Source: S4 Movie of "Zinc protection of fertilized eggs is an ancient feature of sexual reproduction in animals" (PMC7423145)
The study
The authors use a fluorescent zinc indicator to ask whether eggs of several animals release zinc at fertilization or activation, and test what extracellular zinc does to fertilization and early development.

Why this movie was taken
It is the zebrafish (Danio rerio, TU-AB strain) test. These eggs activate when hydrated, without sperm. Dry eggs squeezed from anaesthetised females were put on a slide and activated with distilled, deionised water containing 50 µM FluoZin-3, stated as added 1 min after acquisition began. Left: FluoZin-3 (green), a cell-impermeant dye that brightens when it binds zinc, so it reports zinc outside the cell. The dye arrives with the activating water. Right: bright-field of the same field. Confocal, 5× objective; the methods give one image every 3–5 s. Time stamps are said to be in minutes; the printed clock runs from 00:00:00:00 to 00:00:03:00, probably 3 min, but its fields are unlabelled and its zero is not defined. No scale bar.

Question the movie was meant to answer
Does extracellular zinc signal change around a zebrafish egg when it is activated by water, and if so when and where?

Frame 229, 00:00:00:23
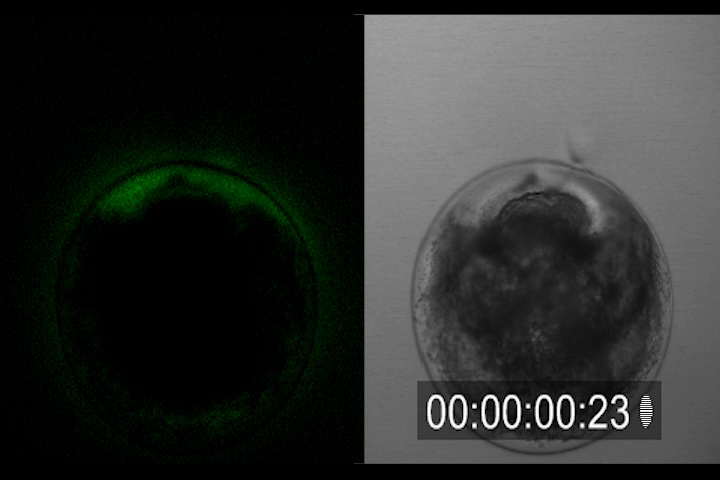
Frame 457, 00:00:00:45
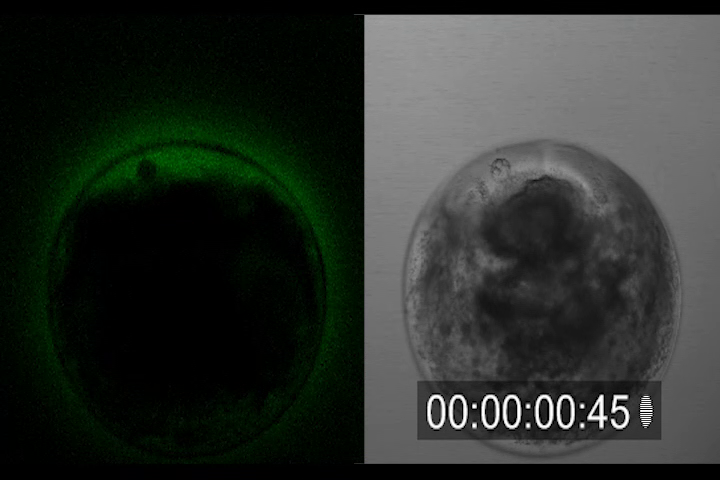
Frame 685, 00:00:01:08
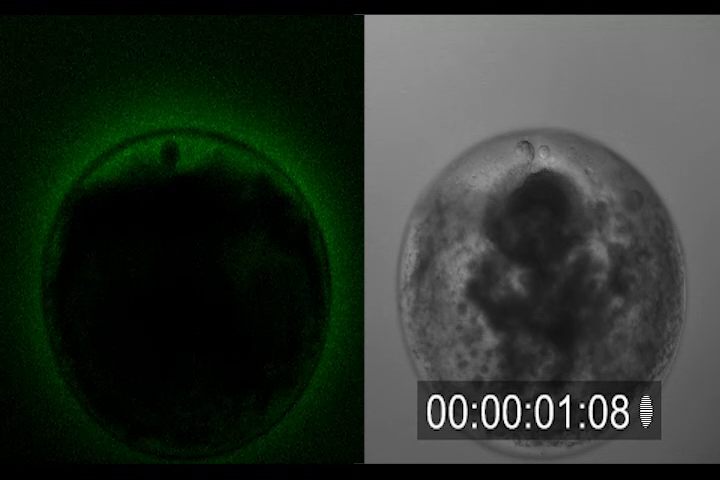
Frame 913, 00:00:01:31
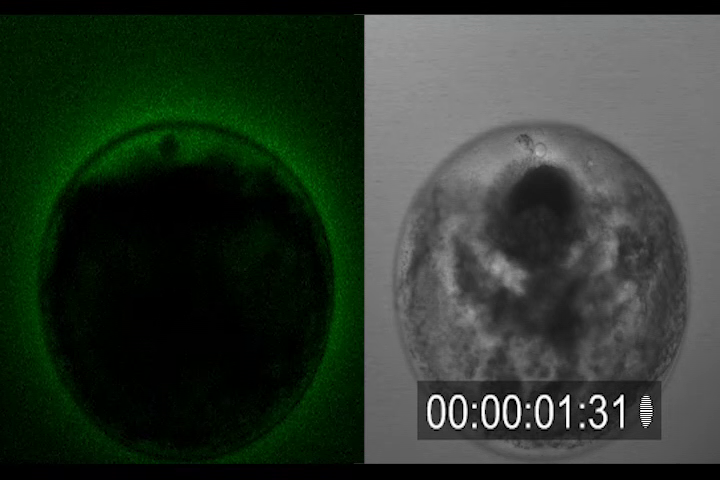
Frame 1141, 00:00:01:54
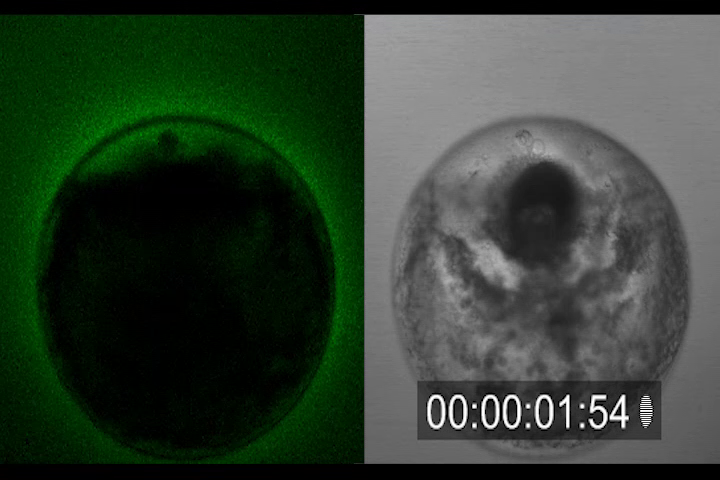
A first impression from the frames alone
The egg vents repeatedly through one outlet, more often after the chorion stops widening. Seen: plumes or droplets leave the same spot at about 0:20, 0:23, 0:57, 1:09, 1:41, 2:04, 2:16, 2:24, 2:40, 2:45 and 2:57. Six of these eleven come after 2:00, when chorion width is nearly steady. Known: cortical granule contents draw water into the perivitelline space, and the chorion hardens after activation. Inference: once the coat can no longer stretch, continued water entry may raise pressure, so the micropyle or a tear acts as a relief valve. Egg contraction could pump the fluid instead. Discrete bursts rather than a steady jet suggest a plug or gel that opens and reseals. If the outlet is the micropyle, this would be an outward flow that could wash sperm away, which is a guess.

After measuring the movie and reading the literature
One swelling fish egg leaks in repeated spurts
In the one zebrafish egg filmed, drops came out eleven times through a single fixed place in its coat as it swelled in water, but the egg was also breaking up, so this may be a leak in a damaged egg rather than a normal valve.

What the claim most needs is missing: a second egg, a close view of the outlet, a change of osmolarity, and proof that this egg stayed healthy. None can be had from this file. What follows concerns one egg.

When a dry zebrafish egg meets water, its cortical vesicles empty, water enters beneath the coat and the chorion lifts away. Here the chorion widened by a third and levelled off. Drops or plumes appeared outside it in eleven episodes, all eleven at one place about 15 degrees right of the top; nothing comparable occurred elsewhere on the scanned rim (24.4 against 2.7). The first reader's times are right on the printed clock, but matching the paper's 100-400 s panels shows that one clock unit is about 5 s, so the film lasts about 15 minutes.

At least some of the fluid comes from inside. Two of three measurable drops glow nearly as brightly as the fluid under the chorion and far above the bath; the third, late one is dim in its centre. A bright streak inside the coat points to the outlet. In the last episode alone, a dark strand of egg mass reaches it. Green signal beside the outlet falls after seven of eleven episodes, two of them early, so there is no clean change from bright to dark discharge.

The proposed link to the coat reaching its limit is not supported. Two events occur near 44 % of the growth and two at 78-84 %. Six of eleven in the last third is expected about one time in eight, and timing does not differ from uniform. Later bursts tend to look larger, with one clear exception, and sparse sampling weakens even that.

The egg's condition is the main caution. Its opaque mass breaks up and spreads rather than rounding into a yolk with a blastodisc, unlike the paper's healthy examples. The simplest account is a swelling, degenerating egg leaking in spurts through one opening. Osmotic pressure, a resealing plug and the identity of the opening, micropyle or tear, are untested; the coat shows no recoil, though none would be visible.

The authors' Fig 2B includes the first plume without comment. The nearest opened study saw zinc signal concentrated near the animal pole in some eggs; repeated drops from one site are what is left as new. Swell-and-burst leakage is known in vesicles (abstract). Whether healthy, later-cleaving eggs do the same is the useful next test.

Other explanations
(1) Intact egg with the micropyle as a relief valve once the coat stops stretching, ~15 %. For: polar position. Against: the first two events come near 44 % of growth and two more at 78-84 %; no significant rise in rate; the egg fragments.
(2) Outlet is the micropyle or a handling tear: undecided at 5x. Position favours the micropyle; stripping, pipetting and later breakdown favour a tear.
(3) Contraction of the egg pumps the fluid, ~10 %: not timed against bursts, so untested.
(4) External drops, bubbles or image artefact, ~3 %. Against: one fixed site, about 9-fold over other angles, seen in both channels, bright early drops. Combing in some frames (1609, 1639) is an encoding blend.
(5) Frequent short jets undersampled at ~5 s per image: not excluded, so 11 is a minimum; minutes-long gaps argue against a steady visible jet.
The remaining ~12 % is unassigned.

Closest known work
Nearest paper opened: PMC7518430 (passages). Zebrafish eggs activated in FluoZin-3 water; some show an asymmetric external zinc signal near the animal pole, explained by the calcium wave starting there. Same dye and stimulus. Left as new: repeated discrete drops from one fixed site, in one egg.
PMC4197780 (abstract only): giant vesicles in hypotonic bath swell, burst, leak and reseal in cycles. Same physical kind; different scale, and here a fixed site in a coat.
PMC12530800 (opened): mouse sperm cross the zebrafish micropyle; micropyle detaches from the egg after 6-7 min; no outflow in the passages read.
PMC9855834 (opened): medaka chorion hardening occludes the micropyle and osmotic water uptake stretches the coat; no venting in the passages read.
PMC11821946 (opened): cortical granule review; nothing on venting in the passages read.
Older non-open work on exudate clearing the fish micropyle is recalled only, not tested.

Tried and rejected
All-angle artefact scan: one site only. Rise in event rate: P 0.12-0.15, KS 0.50, rejected. Clean switch from bright early fluid to dark late fluid: rejected, because dark plumes also follow the bursts at 568 and 688 and none follows 1438. Steady growth of burst size: not clean, 402 px at 1438. Chorion recoil: none resolved. Other movies: no comparable egg. Ten literature searches found no report of repeated ejection through a fish micropyle (the last-named sets covering titles and abstracts only, so weak evidence).

